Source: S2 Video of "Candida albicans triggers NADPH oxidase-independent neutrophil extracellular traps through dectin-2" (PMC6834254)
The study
The authors put mouse bone marrow neutrophils together with C. albicans, either coated with serum (opsonized) or not (unopsonized), and ask whether the cells release their DNA as neutrophil extracellular traps (NETs), and which receptors and signals are involved.

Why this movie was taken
It is one of three live recordings, to be compared with opsonized fungus and with neutrophils lacking NCF-1 (the p47phox subunit of NADPH oxidase). Here the neutrophils are Ncf-1+/+ (NCF-1 present) and the fungus is unopsonized; the paper describes it as pre-germinated before being added. Blue: Draq5, a DNA dye that enters living cells. Red: SYTOX Orange, a DNA dye that cannot cross an intact cell membrane. Green: GFP-expressing C. albicans (strain OG1). The grey background looks like transmitted light (not stated). Single panel, confocal time-lapse; the printed clock runs from 0.0 to 3.1 h over 62 frames (about 3 min apart, inferred). Scale bar 10 µm.

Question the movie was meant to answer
Do neutrophils change after meeting unopsonized C. albicans, in nuclear shape, DNA or membrane integrity, and if so when and where?

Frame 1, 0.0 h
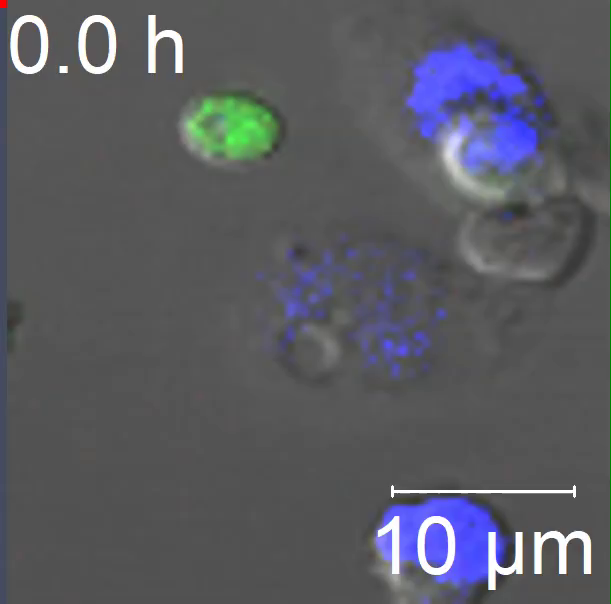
Mouse neutrophils are facing *Candida albicans* here without serum opsonins, so any recognition has to rely mainly on receptors that bind the fungal wall directly, such as Dectin-1 or the integrin CR3, rather than on deposited antibody or complement. Neutrophils normally crawl to a fungus, engulf it and attack it with granule proteins and NADPH-oxidase-derived oxidants; these cells carry NCF-1, so they should be able to assemble that oxidase. In other work, NET release involves chromatin decondensation, loss of nuclear lobes and escape of DNA. The two DNA dyes can follow this: Draq5 shows nuclei in living cells, while SYTOX Orange would mark DNA once a membrane becomes permeable or DNA lies outside.

At the start, the neutrophils appear intact, with no clear SYTOX signal. Two have dense Draq5-stained nuclei, one compact and one spread around a rounded body that may be a vacuole or an ingested particle. A flatter central cell shows only sparse Draq5 in two patches, probably from weak loading or a nucleus out of focus, so this is not evidence of chromatin loss. The GFP-expressing fungus lies free as an oval, about 5 µm long, with no obvious germ tube despite pre-germination. The Draq5-negative neighbour is possibly a marrow erythrocyte.

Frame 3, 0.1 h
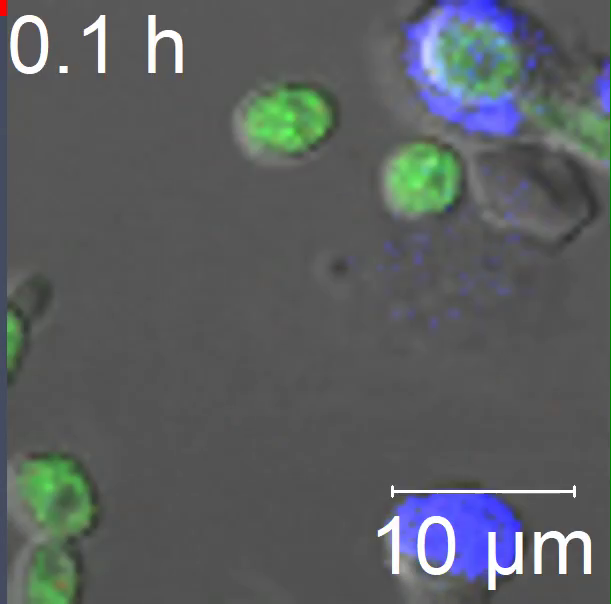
The upper neutrophil appears to hold a *Candida* cell inside it while staying motile. Its nucleus first curves to one side of the rounded body, then encircles it, and that body now carries GFP. This favours the earlier note's ingested particle over a vacuole, with the flexible lobed nucleus pushed aside by a phagosome, though a fungus lying above or below the cell could look similar in one optical plane. Its GFP is weaker than in the free fungi, perhaps because of focus or the phagosome environment, so this does not show killing. A dim, elongated GFP-positive structure beside this cell may be a germinated fungus.

More fungi have entered the field; *Candida* cannot swim, so they probably drifted or settled here. The flat cell's Draq5 is sparser, with no SYTOX Orange to indicate a leak. The Draq5-negative neighbour turns angular, making the erythrocyte identification less secure. No NET release is visible.

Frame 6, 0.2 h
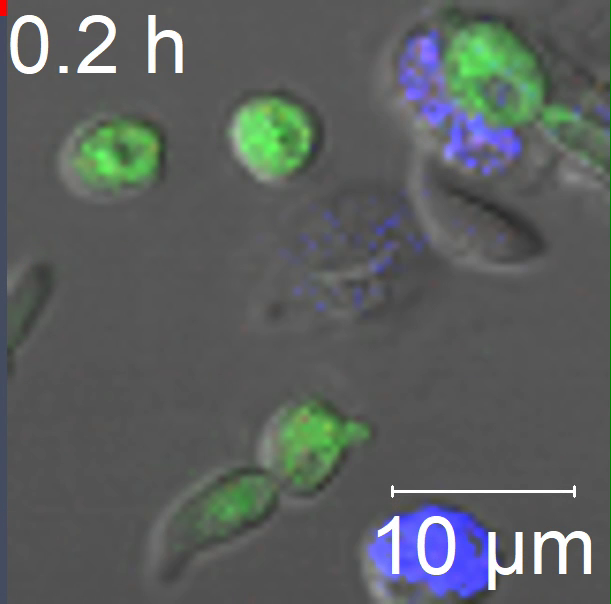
The upper neutrophil still holds its *Candida*, and its nucleus has been rearranged around it: the Draq5 ring has opened into a crescent on one side, as expected if a soft, lobed nucleus gives way to bulky cargo. The fungus's GFP is now about as bright as in free yeasts, so the earlier dimness was probably focus rather than phagosomal damage. Because the fungus lies near the cell edge, touching the elongated GFP-positive structure, engulfment may be incomplete. Draq5 is also patchier, which could be early chromatin loosening or a shift in focal plane.

Free fungi keep drifting. A yeast in a joined pair extends a narrow process of 1 to 2 µm, probably a new germ tube, since this rate suits early hyphal growth.

The flat cell shifts and shows a surface fold, with Draq5 still sparse. The Draq5-negative neighbour becomes lens-shaped, so a tilted, deformable erythrocyte is possible again. SYTOX Orange still reports no leaking or released DNA.

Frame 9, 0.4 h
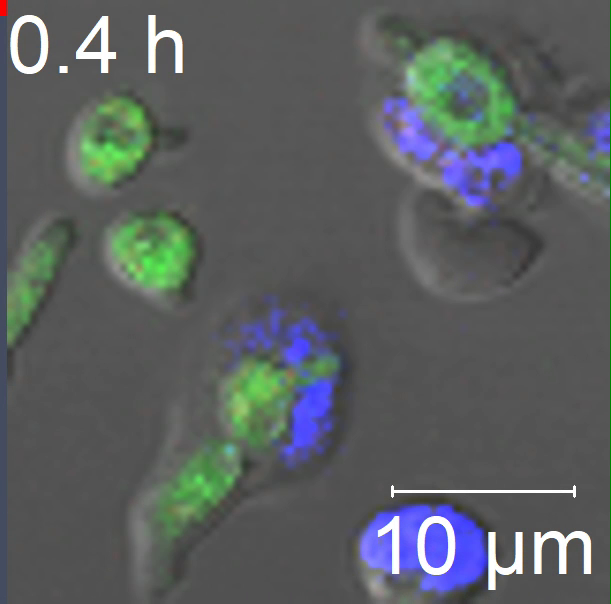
The formerly flat central neutrophil has crawled several micrometres onto the joined *Candida* pair and is enveloping it. Contact and uptake of much of the round yeast take only minutes, while its membrane tapers along the elongated partner in what is probably an actin-driven phagocytic cup, not yet closed. Without serum, direct wall receptors such as Dectin-1 or CR3 could drive this, but the movie does not identify them. Draq5 now shows a dense nucleus pushed beside the yeast, with GFP between its patches, perhaps the germ tube pressing between lobes. This corrects the weak-loading explanation: the nucleus was probably out of focus.

The upper neutrophil keeps its cargo and crescent nucleus. A faintly GFP-positive projection beyond the fungus may be a germ tube growing despite uptake, or another fungus. One free yeast shows a process about 2 µm long, consistent with germination. No clear SYTOX Orange signal appears, so phagocytosis is proceeding without detectable membrane failure or NET release.

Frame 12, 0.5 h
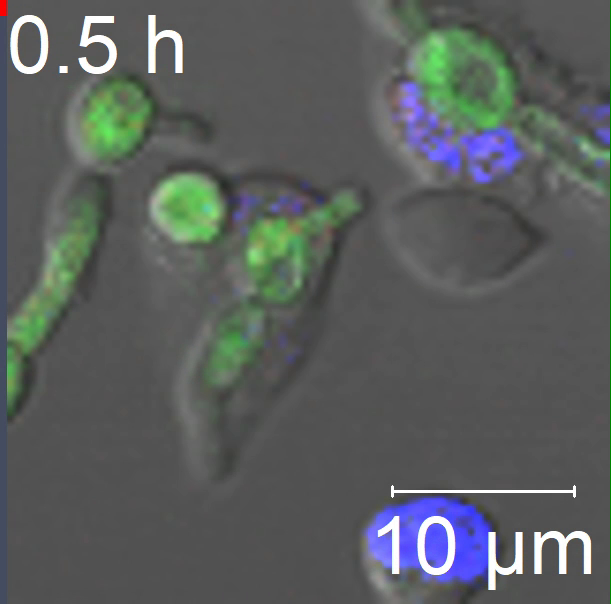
The central neutrophil is now handling several fungi while still crawling. It has carried the joined *Candida* pair about 8 µm toward the free yeasts and touched another one, which swung toward it, trapped by a thin protrusion or simply drifting. Wrinkled membrane beside this yeast probably marks actin-driven ruffling, but engulfment is not established.

The GFP-positive process of its first yeast now reaches or passes the cell edge, supporting the earlier germ-tube reading. Growth, rotation or retraction of the neutrophil could each expose the tip; SYTOX Orange shows no sign that it has pierced the membrane. A free yeast's germ tube lengthened from roughly 1.7 to 3 µm, so germination continues outside.

Draq5 in this neutrophil fell to scattered specks within one frame interval and stayed sparse. Because it was sparse before, then dense, the nucleus leaving focus is likelier than DNA loss, though decondensation cannot be excluded. The upper neutrophil keeps its cargo and patchy crescent nucleus. No NET is visible.

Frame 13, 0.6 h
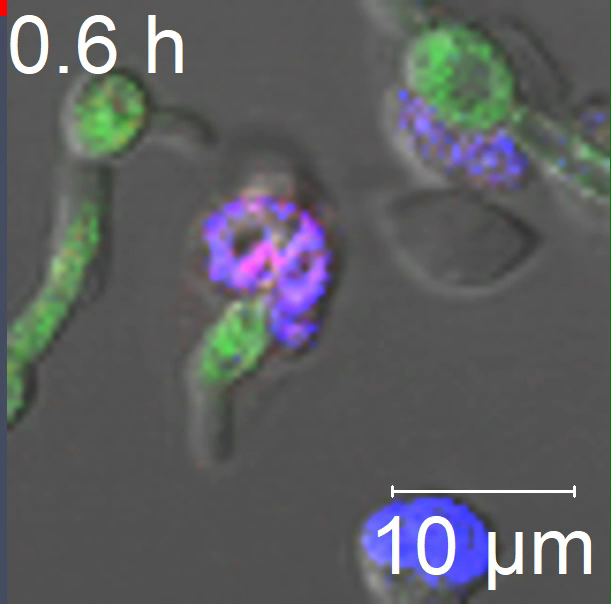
The central neutrophil has begun to lose membrane integrity: SYTOX Orange now stains its DNA for the first time, strongest where the nuclear lobes meet and fainter elsewhere. Because this dye overlaps Draq5 within a nuclear outline, its entry means a breached plasma membrane, with the DNA still largely held in place rather than cast out as a NET. The nucleus is loose, looped and about 7 to 8 µm across, which may reflect early decondensation, though mouse neutrophil nuclei are often ring-shaped. Its dense Draq5 supports the earlier out-of-focus explanation over DNA loss.

The cell has also drawn back from the elongated *Candida*, leaving its hyphal end bare, so that uptake was incomplete. Both round yeasts have left the plane, probably taken in or shifted above or below; lost GFP alone cannot show killing. Oxidative death, or damage by the germ tube, could explain the leak.

The upper neutrophil keeps its cargo and excludes SYTOX Orange, so permeabilization is confined to one cell.

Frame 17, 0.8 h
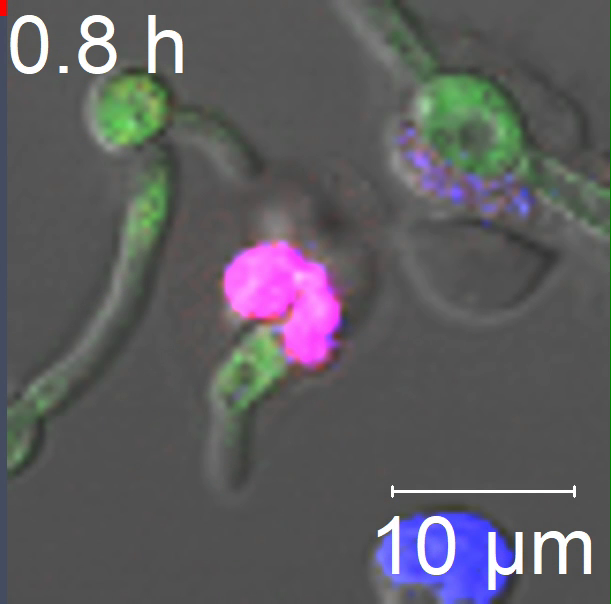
The central neutrophil has now lost its membrane barrier completely. SYTOX Orange reaches its nucleus unevenly, filling one lobe within one frame interval, then the other, so that nearly all its DNA is stained by about 0.7 h and stays so. Meanwhile the open loops close and the chromatin draws into two smooth, joined masses, slightly smaller than the looped nucleus. This weakens the earlier suggestion of decondensation: the nucleus is collapsing rather than spreading, and its DNA stays in place without NET strands. A faint, thin outline swells around the cell, probably plasma membrane ballooning as osmotic control fails, which suggests lytic death. The cause, oxidants or fungal damage, remains unknown.

A neighbouring free *Candida* lengthens its germ tube from about 4 to 6 µm, a normal hyphal rate, toward the dying cell. The hypha protruding from that neutrophil lengthens little, perhaps restrained, though it keeps its GFP. The upper neutrophil shows only faint SYTOX specks, and the lower one, whose compact nucleus has been in view since the start, shows no clear SYTOX, so this death remains local.

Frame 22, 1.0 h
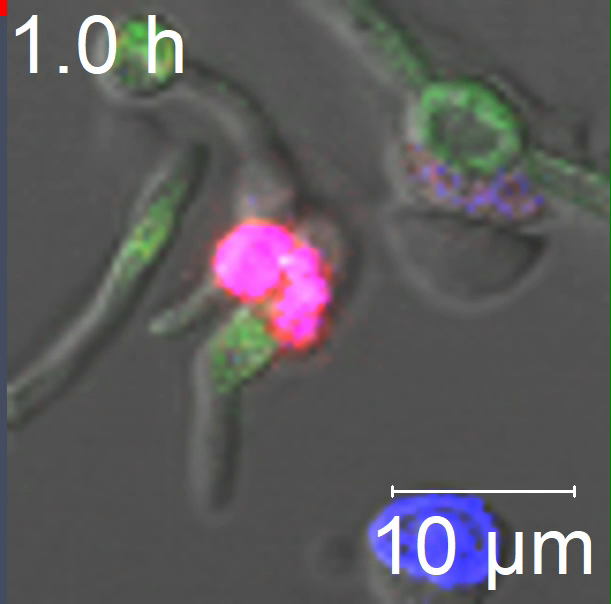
The dead central neutrophil no longer contains its *Candida*. From about 0.9 h a second, weakly GFP-positive process grows out beneath its larger chromatin mass, reaching 3 to 4 µm, probably a germ tube from a yeast it had taken in, although an outside fungus coming into focus is possible. Its first hypha also gains roughly 1.5 µm, so the earlier impression of restrained growth no longer holds. The free yeast's germ tube lengthens to about 8 µm and its tip reaches the corpse; the yeast body then shifts backward, as if continued tip growth pushes against an obstacle.

The corpse's DNA stays compact, its profile only about a tenth larger, though one lobe becomes lumpier and SYTOX now fringes both, perhaps from continued dye binding or slight chromatin loosening. No strands spread onto the fungi.

The lower neutrophil still excludes SYTOX, but from about 0.9 h a clear, rounded bleb bulges from its side and reaches 2.5 to 3 µm. Its membrane may be starting to fail, although living neutrophils can bleb too; no fungus is seen on it, but part of the cell lies outside the field. The *Candida* held by the upper neutrophil develops a larger GFP-free center, probably an expanding vacuole, as germinating mother cells often show. Faint SYTOX specks over that neutrophil's sparse nucleus remain inconclusive.

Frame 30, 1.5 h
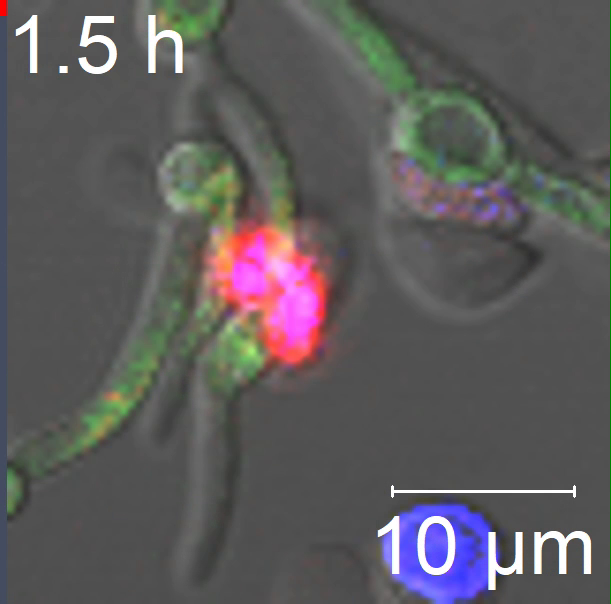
A second neutrophil, the lower one, is beginning to lose its membrane barrier. Its bleb widens to about 5 µm, and from about 1.2 h SYTOX Orange creeps into its Draq5-stained nucleus, still very faintly by 1.5 h, while the nucleus narrows and rounds. This slow seepage contrasts with the central cell, which filled within minutes. No fungus is visible on it, though the cell is cut off by the field edge.

The dead neutrophil's DNA stays as two compact masses until about 1.4 h, its profile widening by a further tenth or so, then loses its smooth form. By 1.5 h the larger mass has broken into lumps, its Draq5 core has shrunk, and SYTOX forms a broad, fuzzy rim. Chromatin may be loosening in the open corpse, or hyphae may be pushing it apart or out of focus. This reaches little beyond the corpse, so no NET is seen.

The *Candida* keeps growing: the corpse's first hypha gains roughly 3 to 4 µm, and the second roughly doubles, swinging parallel to a long neighbouring hypha after touching it. GFP now fills more of the free yeast's tube, consistent with cytoplasm following the tip. A round fungal body beside the corpse enters focus too fast for growth alone. The upper neutrophil's SYTOX specks remain inconclusive.

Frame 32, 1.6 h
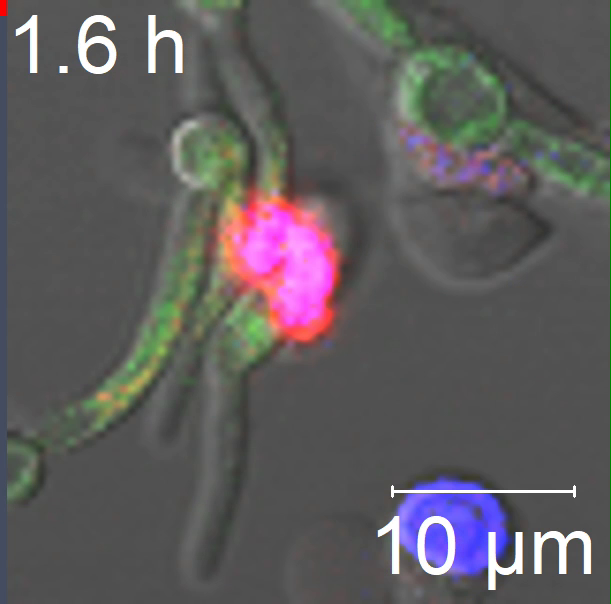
The dead neutrophil's DNA stays in place rather than dispersing. Over about 6 min, the Draq5-stained core of the larger mass goes from separate lumps back to a broad, nearly continuous body joined to its partner, with SYTOX Orange still on it and a narrower fringe in places. Chromatin in a dead cell is unlikely to repack this way, so the earlier shrinking core and fuzzy rim were probably largely a focus effect. The SYTOX-stained profile is nonetheless about a quarter larger than soon after the membrane failed, so slow loosening beneath the focus changes remains possible. No strands reach the fungi.

The lower neutrophil keeps taking up SYTOX: its nucleus is still mostly Draq5-stained but the leak dye is slightly stronger than 6 min earlier, beside its broad bleb.

The *Candida* remains alive and growing: measured against the corpse, the two hyphae pointing away from it each gain roughly 1 to 1.5 µm, a normal hyphal rate, so the neutrophil's lysis has not stopped them. The whole field shifts together, so the cells' apparent movement is drift rather than migration. The upper neutrophil keeps its patchy nucleus and inconclusive SYTOX specks beside the vacuolated fungus.

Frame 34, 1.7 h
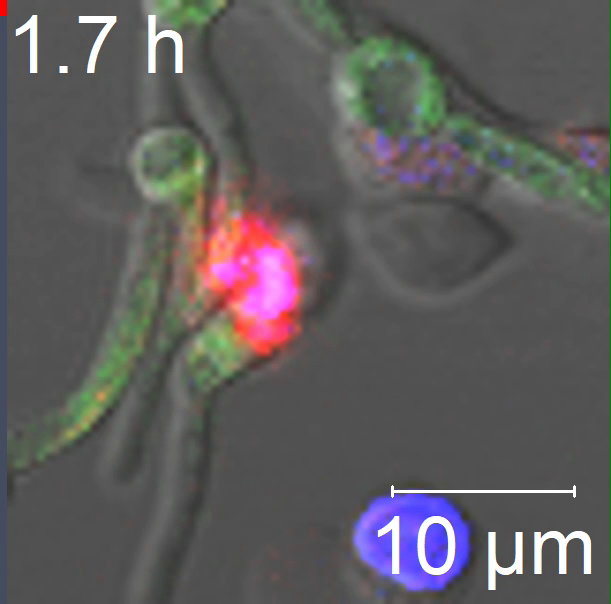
The dead neutrophil's DNA looks less compact again. Across about 6 min, Draq5 shrinks stepwise to a small spot in the nuclear mass nearest the round yeast and withdraws from the far end of the other, leaving SYTOX Orange alone there. Faint SYTOX also reaches 1 to 2 µm along the adjoining hyphae. Chromatin may be loosening and clinging to the fungus, but focus has probably shifted too, since the yeast's GFP changes to a rim around a darker centre, perhaps its vacuole. A short local haze is not yet a NET.

The lower neutrophil's slow leak continues: SYTOX, weak but above its starting level, now lies over much of its Draq5-stained nucleus, beside a bleb about as wide as the nucleus.

Fungal growth continues: beyond drift, the shorter hypha gains about 1.5 µm, and the longer one leaves the field. The upper *Candida* shifts 1.5 to 2 µm relative to its neighbours, pushed by its lengthening hypha or moved by its neutrophil, whose nucleus is more scattered but only SYTOX-speckled. A similarly speckled object, possibly another neutrophil, enters beside that hypha.

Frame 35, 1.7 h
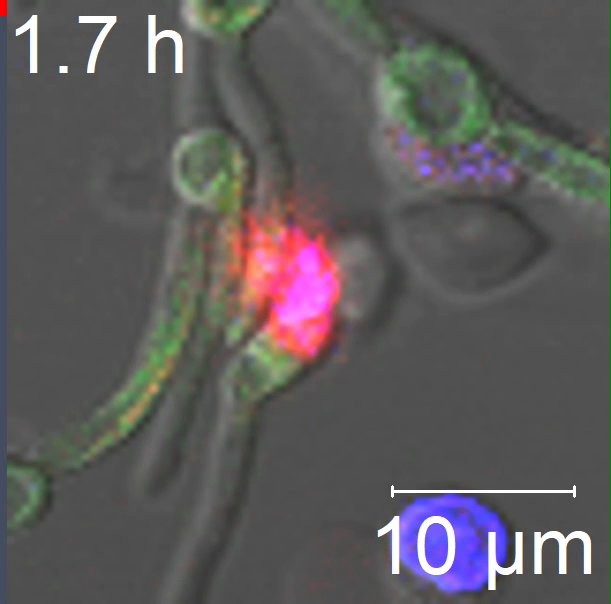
The dead neutrophil's chromatin looks looser still at one edge, while most of its DNA stays in place. The mass nearest the round yeast loses its last dense Draq5 spot and keeps mainly SYTOX Orange, with a faint SYTOX haze still reaching only 1 to 2 µm past it, along and between the adjoining hyphae. The other mass keeps a solid Draq5 core and regains some signal at its far end, so focus still contributes and may explain much of the change. Slow unpacking in an open corpse is possible; active NET release is not shown. A thin SYTOX line also flanks the long hypha, but it does not connect visibly to the corpse and could be adsorbed DNA or dye on the wall.

An unstained rounded body beside the corpse is clearer, possibly a membrane bleb or another cell coming into focus.

The upper neutrophil's Draq5 remains patchy with fewer SYTOX specks, arguing against progressive leakage there. The lower one, by contrast, keeps the faint nuclear SYTOX it has been gaining. After allowing for drift, one hyphal tip gains perhaps 0.5 µm, so *Candida* probably keeps growing.

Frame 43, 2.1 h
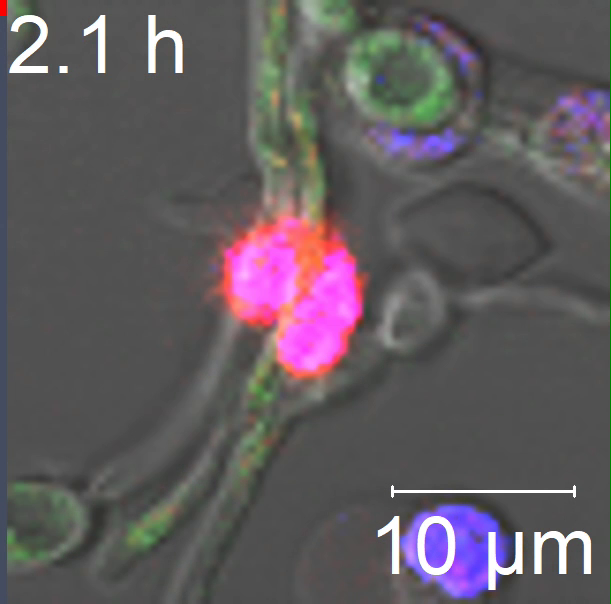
The dead neutrophil's nucleus is now clearly larger than before, although its DNA stays in place about 1.4 h after its membrane failed. The mass near the hyphae almost disappears around 1.9 h, then returns within minutes as a smooth body with a dense Draq5 core. Dead chromatin would not repack like this, and the round yeast leaves the plane as the hyphae sharpen, so that part was mostly a focus change. Once back in focus, however, the SYTOX-stained profile covers about 50 µm², against 36 to 38 µm² at 1.4 to 1.6 h. Slow decondensation in the open cell would do this, though the new plane may also cut the nucleus more broadly. SYTOX Orange forms a fringe of about 1 µm, with a hypha apparently running through the cleft between the masses, and no strands extend.

The lower neutrophil's nucleus has become visibly SYTOX-stained, nearly twice the level at 1.7 h, with a wide membrane balloon beside it: a second, slower loss of membrane integrity.

*Candida* keeps growing: one hypha gains about 5 µm, a normal rate. The unstained body I called a possible bleb shows a wall-like rim and a long thin process, suggesting a germinated fungus with little GFP, dead or non-expressing. The upper neutrophil's Draq5-stained nucleus now flanks its *Candida* on two sides within a visible cell outline, supporting uptake of the mother cell; like its speckled neighbour, it has only weak SYTOX specks.

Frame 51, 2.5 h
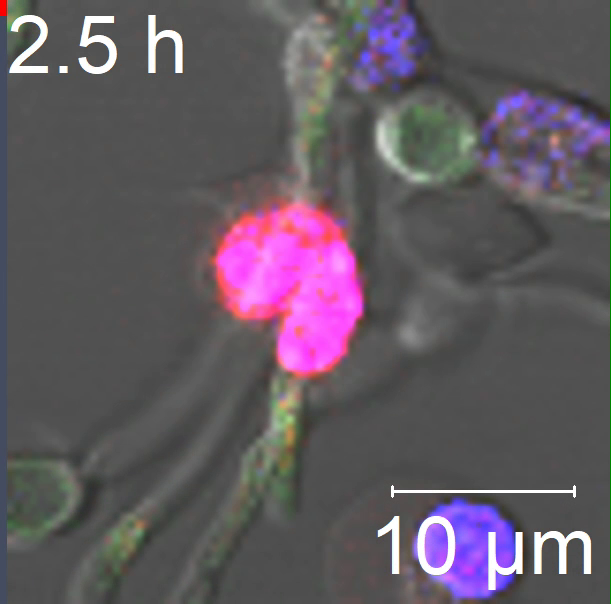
The dead neutrophil's nucleus keeps swelling nearly 2 h after its membrane failed, while its DNA stays together. Its profile grows by about a tenth, to 56 µm², and Draq5 now fills the cleft between its two masses, giving one horseshoe; the lobes may be merging as chromatin expands, and the hypha I placed in that cleft leaves the plane, so it probably passes above or below them. SYTOX Orange remains a thin fringe with a faint local haze, so decondensation is likely but NET release is not shown.

The lower neutrophil goes on leaking: SYTOX over its small, round nucleus rises by a further 40%, and its balloon spreads wider than the nucleus.

*Candida* keeps growing beside the corpse. From about 2.3 h a GFP-positive process forks off below it and reaches roughly 4 µm, either a lateral branch or another hyphal tip emerging from beneath.

The upper *Candida* moves about 3.5 µm toward the corpse, and its neutrophil's nucleus goes from flanking it to lying wholly on one side, toward the neighbouring hyphae. The fungus may be slipping out, pushed by its own hypha, or the neutrophil may be crawling off it. The speckled neighbour, richer in Draq5 and with few SYTOX specks, is probably another intact neutrophil, now against the yeast's other side.

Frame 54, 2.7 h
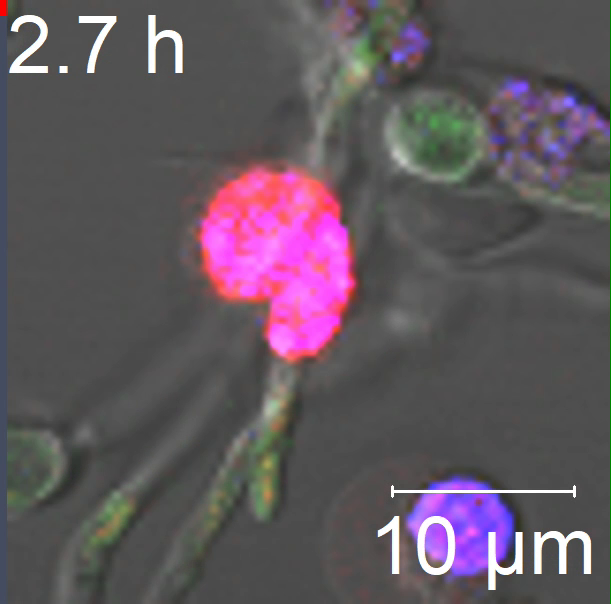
The dead neutrophil's nucleus swells further, with its DNA still held in one mass. The cleft briefly reopens near 2.6 h and then fills again, and the horseshoe ends about 1 µm longer with a broader, rounder upper part; its profile grows by about 15% in some 9 min. Draq5 there turns mottled, with more SYTOX Orange alone between. Hydration and loosening of chromatin in an open cell could do this, and steady growth in both length and width makes a focus shift alone less likely. No strands spread out, so released NETs are not shown.

The lower neutrophil's leak is now plain: SYTOX covers most of its rounded nucleus, a third stronger than at 2.5 h, with faint SYTOX specks inside the membrane balloon. It remains weaker than in the corpse.

*Candida* keeps growing: the forked process gains roughly 1 µm after drift. The upper neutrophil, which had moved off its yeast, shows its Draq5 in small patches on either side of a GFP-positive hypha, suggesting a flexible nucleus moulded around the fungus, or lobes leaving the plane. The speckled neighbour stays beside the yeast, along its hypha, without clear leakage.

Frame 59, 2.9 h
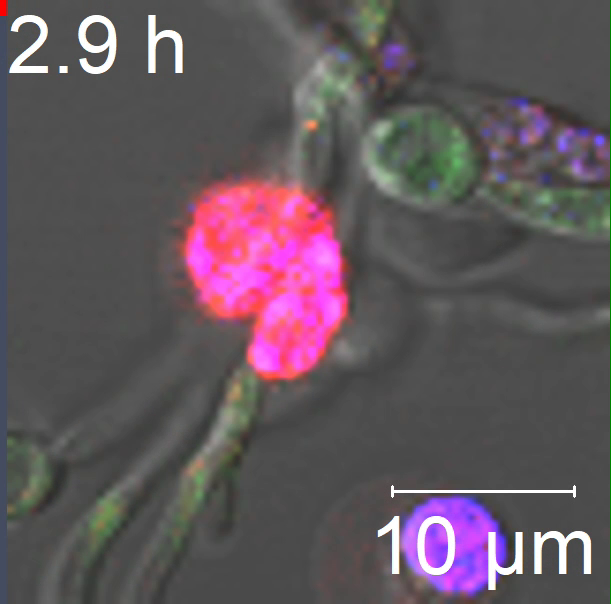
The dead neutrophil's nucleus continues to swell more than 2 h after its membrane failed, with its DNA still in one horseshoe. Each dimension gains only about half a micrometre, but the profile as a whole grows by a further tenth, to about 72 µm². Draq5 is mottled over the upper lobe and SYTOX Orange forms only a narrow fringe. Chromatin is probably still unpacking and taking up water, yet no strands are released.

The lower neutrophil keeps leaking: its smooth, round nucleus takes on an even SYTOX signal over Draq5, about a quarter stronger than at 2.7 h, though still weaker than the corpse's. The faint, wide outline beside it is probably its ballooned plasma membrane. No fungus is visible on it, so spontaneous death of an ageing cell is plausible, but the part of the cell beyond the field edge could be touching one.

Below the corpse, the forked hypha swings about 2 µm sideways and its short arm loses GFP, probably by tilting out of focus, since hyphae do not normally retract. The upper neutrophil's small nuclear patches stay by the GFP-positive hypha, and its neighbour stays beside the yeast, both with only weak SYTOX specks.

